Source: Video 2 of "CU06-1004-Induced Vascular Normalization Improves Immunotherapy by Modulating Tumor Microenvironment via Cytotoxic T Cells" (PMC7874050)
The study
The authors treat tumor-bearing mice with CU06-1004, a small molecule that acts on endothelial cells, with or without anti-PD-1, and examine tumor vessels, immune cells and tumor growth.

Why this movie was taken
It appears to belong to the live permeability imaging of tumors with and without CU06-1004. GFP-expressing Lewis lung carcinoma cells (LLC-GFP) were grown in a dorsal skinfold chamber in BALB/c-nu/nu mice; permeability was measured 4 days after drug or vehicle. Dye-conjugated anti-CD31, an endothelial marker, was injected intravenously; the text also describes Evans blue as the tracer. No color key is given: red is probably CD31, blue probably the tumor cells and yellow-green probably the tracer. Single panel. It is labelled "Before" at the start and 45:40 at the end, probably min:s; the text says "20-s time-lapse", possibly the frame interval. No scale bar is visible. The file does not say whether this is the vehicle or CU06-1004 animal.

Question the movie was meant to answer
Where does the injected tracer go over time, relative to the vessels and surrounding tissue?

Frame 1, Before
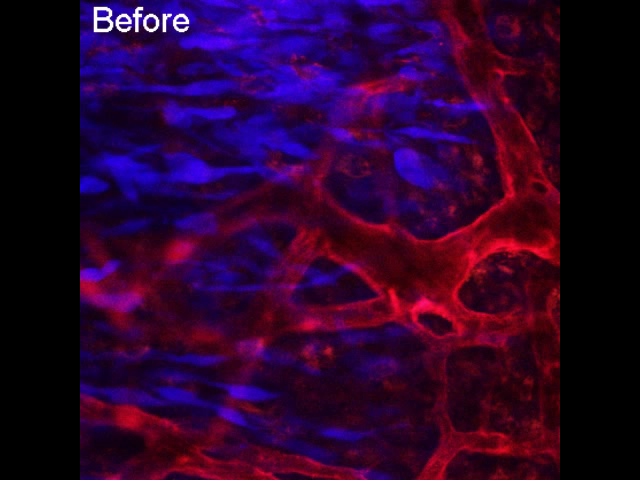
The tumor is Lewis lung carcinoma growing in a skinfold chamber and fed by a network of endothelial tubes. Anti-CD31 probably gives the wall signal and GFP the tumor-cell signal. In healthy vessels, endothelial junctions hold back most plasma protein. In many tumors, VEGF loosens these junctions and pericyte cover is poor, so albumin-sized molecules escape. The experiment tests that barrier: a blood-borne tracer, probably Evans blue, which binds albumin, should fill perfused lumens first and then reveal any leak by appearing outside them. CU06-1004 is meant to tighten the barrier, but the file does not say whether this animal received it. Nude mice lack most T cells, so T-cell responses should contribute little here.

At baseline, no tracer signal is evident in either lumen or tissue. CD31 outlines a wide, uneven trunk that branches and rejoins around small islands of tissue, an irregular form typical of tumor or remodeling vessels, though shape alone does not show leakiness. Elongated tumor cells lie roughly parallel, probably spreading along host tissue fibers, and crowd the side away from the widest trunk. Granular signal between vessels may be antibody taken up by macrophages, or autofluorescence. Because it precedes the tracer, it should not be counted as leak.

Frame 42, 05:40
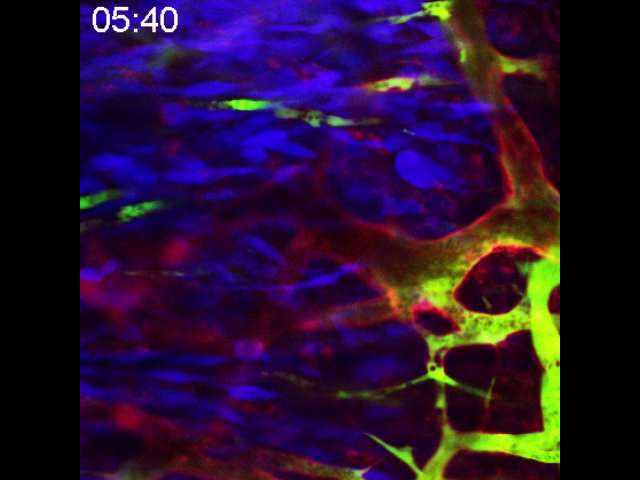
Blood is delivering the tracer very unevenly, so this interval shows mostly perfusion rather than leak. The side vessel fills within the first 20 seconds, and a few slender segments among the tumor cells, probably capillaries, follow. The narrow connecting capillary fills around 02:00–03:00 and opens into the plexus at 03:00–03:40. From there tracer enters the trunk and reaches its upper junction at about 04:40. The upper trunk is being filled separately from its far end; by 05:40 its lower segment is still nearly empty, as is the trunk's far arm. If the clock is min:s, this is slow, since blood circulates through a mouse in seconds. Flow there is probably sluggish, with weak pressure differences across the looped network. Those walls did bind intravenous anti-CD31, so they are reachable by blood. Dark specks in the tracer are probably blood cells, and streaks in the trunk suggest labelled plasma mixing with older plasma.

Most tissue islands remain dark, so broad leak is not evident. The CD31-channel signal inside the side vessel jumps as tracer arrives, so that channel also picks up tracer. Thin spikes beside the connecting capillary could be fine sprouts or early escape along matrix fibers.

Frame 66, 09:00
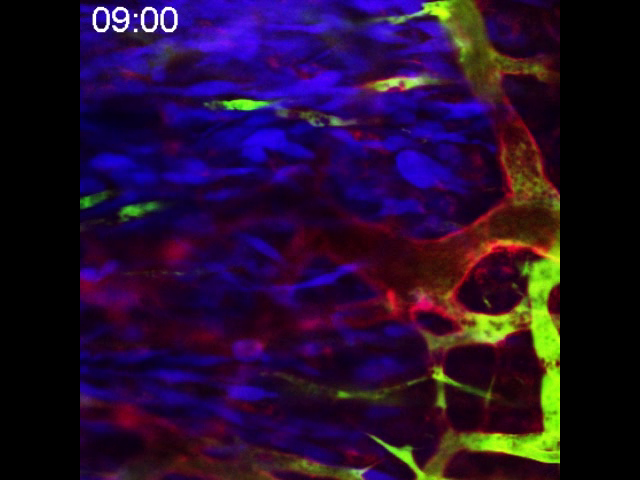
The network is redistributing its blood, and this interval again shows changing flow more than leak. The trunk's middle loses most of its tracer by about 07:20 and is nearly clear by 09:00; the lower part of the connecting capillary and the junction beneath it also dim. Meanwhile the upper trunk and the segment below it gain speckled tracer, and the side vessel stays bright. Such selective loss argues against clearance from the whole circulation, although saturation could hide a modest fall in the side vessel. More likely, pressures across the loops shifted and less-labelled plasma displaced the tracer. Tumor vessels elsewhere often show intermittent or reversing flow.

A round, unlabelled body at the capillary junction is gone by about 08:00. It may have been a lodged blood cell, but whether it affected flow is unclear.

The tissue islands remain dark, so the lost tracer did not visibly spread into them. The thin spikes persist as nearby lumens dim, which fits stagnant plasma in blind sprouts or tracer held on matrix.

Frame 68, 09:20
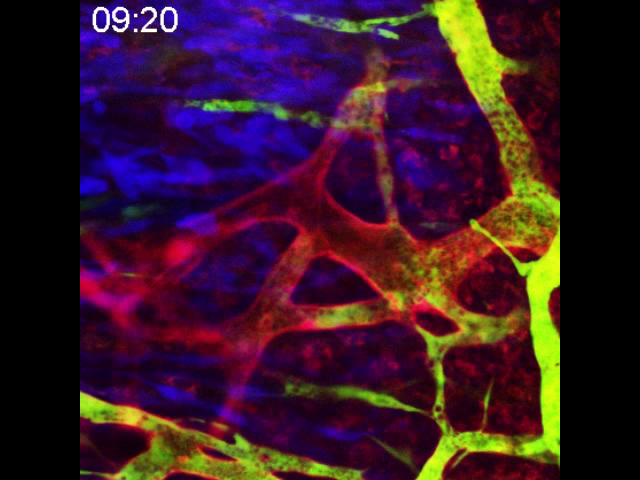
The vessel network did not remodel in 20 seconds. Tumor cells, capillaries and walls all changed together, so the focal plane almost certainly moved in depth, and tracer brightness cannot be compared directly with 09:00. The new plane shows the trunk's far arm dividing into several CD31-lined branches that loop around tissue islands. Tracer is dense in the upper trunk, speckled where the trunk meets the plexus, and faint in the far arm, although a slender vessel and one end of the far branches do carry it. This supports uneven delivery, probably with several separate inflows; the dark specks are probably blood cells in labelled plasma.

The tumor-cell pattern was almost unchanged between 05:40 and 09:00, so this jump in depth does not explain the earlier emptying of the trunk. The earlier frames did, however, sample only one level of a thick lumen. A speckled, tapering tube now joins the connecting capillary, suggesting that some spikes are fine vessels rather than leak. The islands gain granular CD31-channel signal, possibly phagocytes at this depth, but no obvious tracer haze.

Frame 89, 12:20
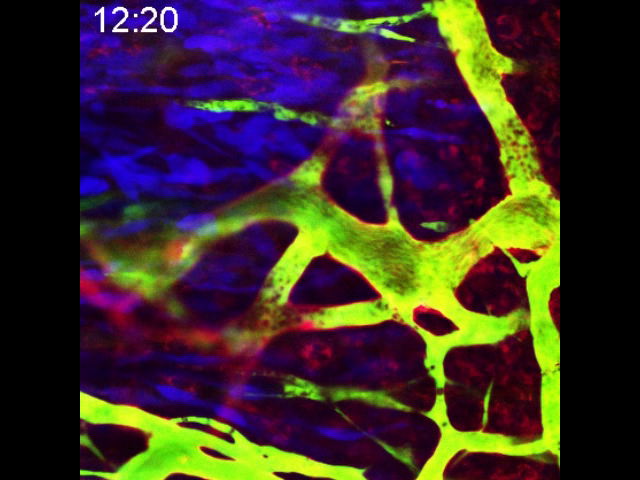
Blood is now refilling the trunk from its far arm, whereas the first filling came through the plexus and never reached that arm. By 09:40 tracer reaches the far branches while the central trunk and its upper junction are still draining. By 10:00 it fills the far arm and the near part of the mid-trunk, by 11:20 the plexus and connecting capillary are full, and only by 11:40 does the upper junction fill. The front from 09:40 to 10:00 moves along the trunk within one plane, so a real change of inflow is well supported, despite a brief depth shift at 10:20. Pressure shifts between competing inflows probably drive it. The lower vessels also brighten sharply by 09:40, so a fresh tracer bolus is possible. Streaks along the trunk fit labelled and unlabelled blood moving in layers.

Even with nearly full lumens, the tissue islands stay dark and sharply bounded, so rapid, broad leak is not evident, though slower escape remains possible. One spindle-shaped body in an island brightens; it could be a cell taking up tracer or a short capillary segment. A slender strand now links the tapering tube to the lower junction, favouring fine vessels over leak.

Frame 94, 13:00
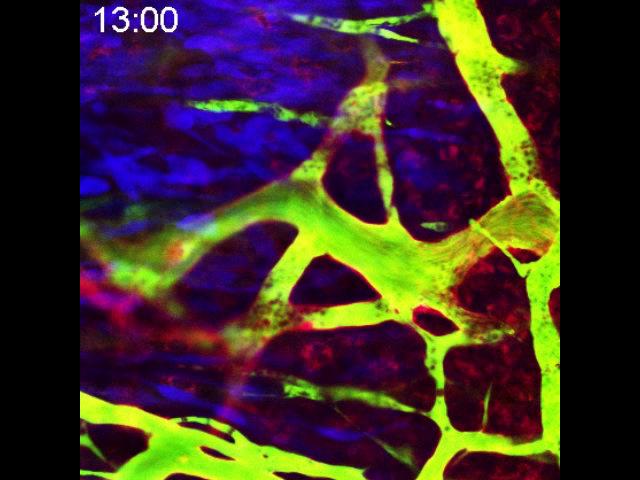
Two streams of blood with different tracer content are still competing for the trunk. Between 12:20 and 13:00, the mid-trunk changes from dark and streaked to well filled, continuous with the far arm. The upper junction loses tracer and becomes streaked, and the plexus branch toward the side vessel loses nearly half of its displayed signal. Neighbouring segments changing in opposite directions point to shifting inflow rather than a loss of tracer everywhere. The curved streaks suggest layered, low-mixing flow, although still frames do not show its direction.

The general dimming at 12:40 is mostly a brief depth shift, because vessels throughout the tumor side fade together as the tumor cells brighten, and nearly all of it reverses 20 seconds later. It should not be counted as a pulse of unlabelled plasma.

Where the wide lumen dims, a thin tracer-filled strand shows across it, probably a separate capillary. The islands remain dark even beside emptied segments, so tracer loss still looks like washout through the vessels, not obvious leak.

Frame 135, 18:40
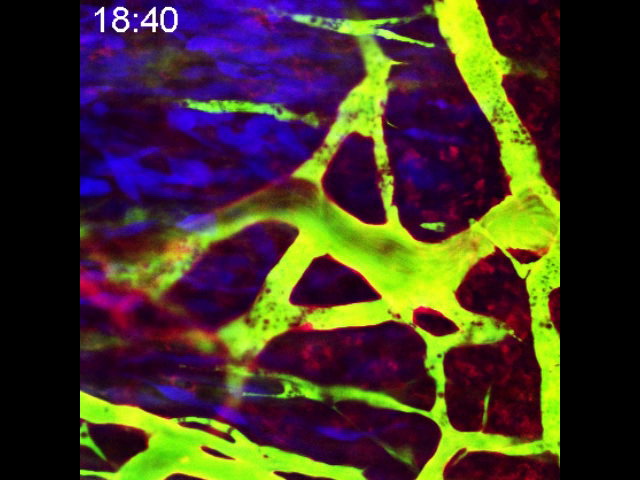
The vessel network is moving toward fuller perfusion, and tracer is beginning to build up faintly in tumor tissue. By 14:00, tracer-rich plasma has replaced most of the streaked blood in the trunk near its upper junction and has refilled the plexus branch toward the side vessel. Over the next minutes, the tumor-side branches and the lower end of the far branches fill more slowly, as expected for low flow through secondary paths.

Mixing stays incomplete: from 14:40 a dim band persists along the far arm, and by 17:40 a dark patch lies in the mid-trunk. These are probably tracer-poor or red-cell-rich streams, since packed red cells exclude plasma dye and absorb light. Dark bodies also gather in the slender capillary above the trunk from 15:40 and remain clustered there, consistent with slow or intermittently stalled blood cells.

Tracer more clearly outlines the tapering tube's end around an elongated unlabelled space, supporting the fine-vessel reading. From about 14:00 a weak, smooth haze rises steadily among tumor cells beside the slender tumor vessel, while the focal plane holds. It may be early slow leak or blur from vessels filling above or below. The islands between the wide vessels remain dark.

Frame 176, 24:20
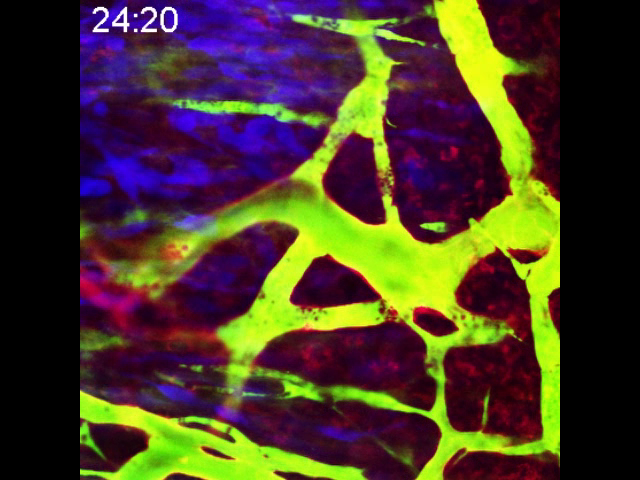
Blood cells thin out in the wider vessels while collecting in narrower or slower ones. Specks in the upper trunk move toward its lower junction by about 20:00, return partly around 21:00, then stretch into streaks near 22:40; by 24:20 that lumen is nearly uniform. The side vessel likewise goes from specks to streaks and then to nearly uniform signal. Labelled plasma probably displaced slow cells, although faster cells blurring during the scan could look similar. The mid-trunk's dark patch fades too, as better mixing would predict.

The cluster in the slender capillary barely moves, strengthening the case for a stall. By 23:20 another gathers where a plexus branch meets the small island and is still there at 24:20; these are probably packed red cells.

The tumor-side haze keeps brightening in an unchanged plane and is now about three times its level at 13:00 on the displayed scale, although the wide lumens have been full for minutes. That favours slow escape of tracer over simple filling. Faint parallel strands also reach farther among tumor cells beyond the tapering tube; late-filling fine vessels could contribute there. The larger islands between wide vessels remain dark, so leak is local.

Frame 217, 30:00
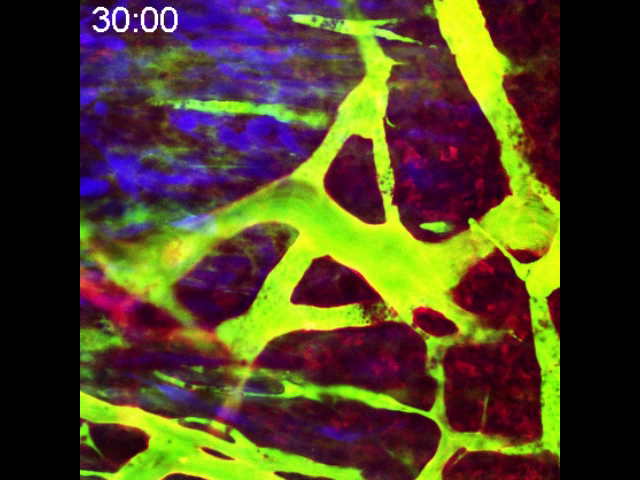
Tracer is spreading more widely through the tumor-side tissue, so slow leak is now the better reading. At 24:40 the haze steps up everywhere in a single interval, with tumor cells dimming and the CD31 channel rising in every island. That step probably reflects a small change of depth or detector setting. After it the rise continues gradually: by 30:00 haze is clearly stronger around the slender tumor vessel and among tumor cells below it, and net-like strands brighten in the island beneath the far arm. Albumin-bound dye escaping and spreading along matrix would do this; late-filling capillaries may add a little. The small islands near the side vessel stay dark, so leak is local.

Flow remains unsteady. A dense swarm of dark bodies, probably red cells, fills the tumor-side branch at 26:20, turns to streaks by 26:40 and has mostly gone by 27:20, as expected for a brief slowdown that then released. At 30:00, tracer bridges the far arm to that branch's lower end, while the vessel descending from it dims. The upper trunk and side vessel regain specks, so their earlier clearing was temporary. The slender capillary's cluster thins, but the plexus cluster persists and extends.

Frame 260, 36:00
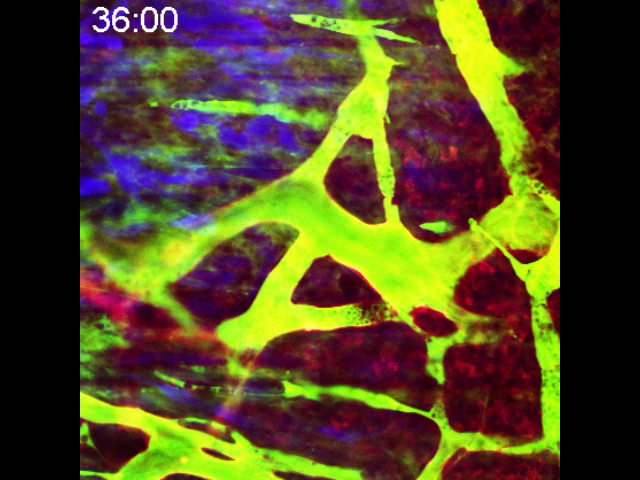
Tracer keeps accumulating in tissue while most of the network stays filled. Beside the slender tumor vessel the haze levels off after about 31:00, but it continues to strengthen in the islands on both sides of the slender capillary, which were dark at 24:20. The share of tissue between vessels that is clearly tracer-positive rises from about 16% at 30:00 to 26% at 36:00. Focus flicker adds to the peak at 36:00, when a side spur of the upper trunk also brightens, but it does not explain a trend over several minutes. Spread from the tumor-side vessels along matrix is the likeliest cause. The small islands near the side vessel remain dark in the tracer channel. Their CD31-channel background does rise, and because that channel picks up tracer, faint entry there is not excluded.

Blood cells keep passing through or jamming in narrow segments. Between the two junctions of the connecting capillary, tracer thins into a gap by about 31:00 and is still missing at 36:00, with dark specks gathered below it. Packed red cells or a local stall probably displaced the plasma there. The plexus cluster persists, and specks in the upper trunk thin, return around 35:00 and thin again.

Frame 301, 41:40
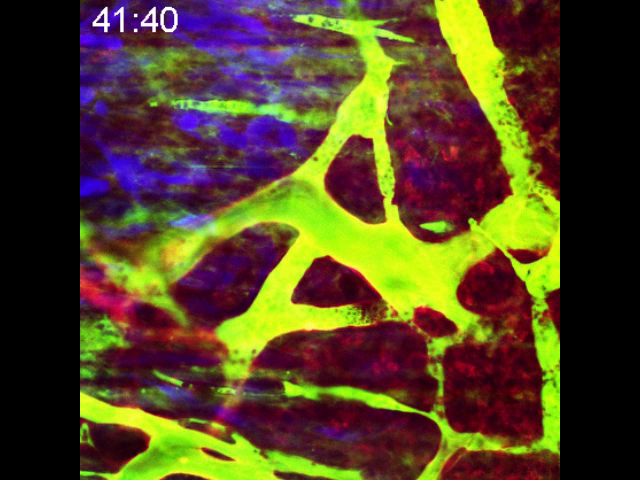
Blood is reopening side paths in an already filled network, while red-cell traffic stays intermittent. The connecting capillary's gap begins to close from below at 37:00 and carries a continuous, narrow tracer thread by 39:00, so plasma probably slipped past packed cells as a local stall eased. A small group of dark bodies, probably red cells, enters the tumor-side branch at about 38:00 and largely clears by 39:40. The vessel descending from that branch, dim at first, then carries tracer across more of its width, with specks in it. This order fits a brief slowdown followed by renewed outflow, though depth may add to it. By 41:40 specks crowd the upper trunk again, while the plexus cluster persists.

The tissue haze is near a plateau among the tumor cells, as expected if escape and clearance or washback come closer to balance. It still edges upward to about 40:20 in the large island beside the slender capillary. The dip at 41:40 reaches many regions together and so probably reflects focus depth; it does not undo the earlier build-up. The far-arm bridge fades and partly returns, so it does not establish new flow. The small islands near the side vessel stay dark.

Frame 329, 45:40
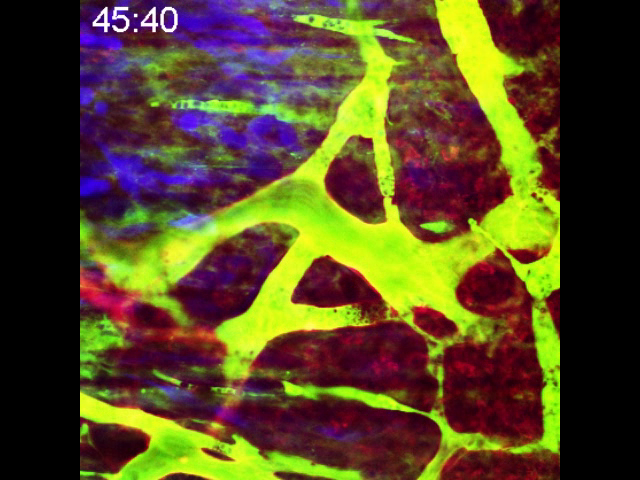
Blood keeps moving unevenly through a largely filled network to the end. The specks crowding the upper trunk thin out by 45:40, leaving mostly uniform tracer. A dark swarm, probably red cells, appears in the lower vessel on the tumor side at 44:40 and is largely gone 20 seconds later, as in a brief slowdown and release. The slender capillary and plexus keep their clusters, and the connecting capillary keeps its thin thread. The far arm's end fills more broadly by 43:00, dims and fills again, while curved bands persist upstream, consistent with poorly mixed plasma streams.

Haze among the tumor cells holds its plateau. It continues to rise in the large island between the slender capillary and upper trunk, and weakly beyond the upper trunk; depth contributes, since the trunk's spur brightens too. The small islands near the side vessel remain dark.

Over this recording, tracer therefore stays mainly inside vessels at first, then escapes slowly, beginning in tumor-side tissue and extending into nearby islands. A companion recording from the same study shows earlier, broader escape. Because the animals' treatments are unlabelled and vessel filling differed, the contrast cannot be credited securely to CU06-1004.

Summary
Plasma carries the tracer into a looped network of CD31-lined vessels, and endothelial junctions determine how much escapes. At baseline neither lumen nor tissue shows tracer. Filling is uneven: the side vessel is bright within 20 seconds, while tracer reaches the plexus only at 03:00–03:40 and the upper trunk is still only partly filled at 05:40. The mid-trunk then empties by 09:00 and refills from its far arm between 09:40 and 11:40, so competing inflows probably shifted as pressures across the loops changed. A focus change at 09:20 complicates brightness comparisons, but the refilling order within the new plane supports real redistribution.

By 18:40 most of the wide vessels carry tracer, with layered streams in the trunk. Dark bodies, probably red cells, cluster in narrow segments or pass in brief swarms through wider ones. From about 14:00 a haze rises among the tumor cells. It steps up at 24:40, probably through a small depth or detector change, then grows gradually, spreads into nearby islands, and largely levels off after 36:00. Small islands near the side vessel gain little obvious tracer. Vessel layout stays largely stable.

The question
Tracer goes first and mainly into vessel lumens, moving between segments as perfusion changes (05:40, 09:20, 18:40). It then appears slowly in tissue, beginning on the tumor-cell side. The share of tissue between vessels that is clearly tracer-positive is about 0% at 14:00, 3% at 24:00, 16% at 30:00 and 25% at 45:40. Most of this build-up occurs in a nearly constant plane beside full lumens, which favours slow local escape over late filling, although the 24:40 step and focus flicker add to it. The display clips faint tracer to black, so dark islands may not be tracer-free. Their CD31-channel background also rises, and that channel picks up tracer.

In the study's companion recording, tracer fills most CD31-lined vessels within 20 seconds, and the tracer-positive share of tissue, measured the same way, is already about 11% at 10:00 and 35% at 24:00. Later the gap narrows, to about 35% versus 26% at 36:00. Slower vessel filling here explains part of the delay. A tighter barrier is also plausible: the related study of this drug, then called Sac-1004, found less leak in mouse tumors (PMC4058043). Neither file names its treatment, each shows one field, and display scaling may differ, so a CU06-1004 effect is not established and no permeability value follows.

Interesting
1. The trunk is filled by different inflows at different times: through the plexus first (03:00–05:40), then from the far arm (09:40–11:40). Arteriolar tone or downstream resistance may have changed. I am fairly confident of redistribution, less so of true flow reversal. Fast line scans of labelled red cells, with blood pressure recorded, would test this.

2. Dark bodies stay clustered in the slender capillary from 15:40 and in the plexus branch from 23:20. Packed red cells may be stalling there and limiting oxygen delivery. Persistence is clear; cell identity is only probable. Labelling red cells, leukocytes and platelets, plus an oxygen probe, would separate simple stalls from adhesion or clotting.

3. Haze begins where tumor cells lie parallel and only later enters nearby islands. Tumor-derived VEGF could loosen nearby junctions, or aligned matrix could guide or hold tracer. I have moderate confidence that it is leak; its source vessel is not resolved. Repeated z-stacks with collagen imaging and two tracer sizes, followed by VEGF blockade, would test this.

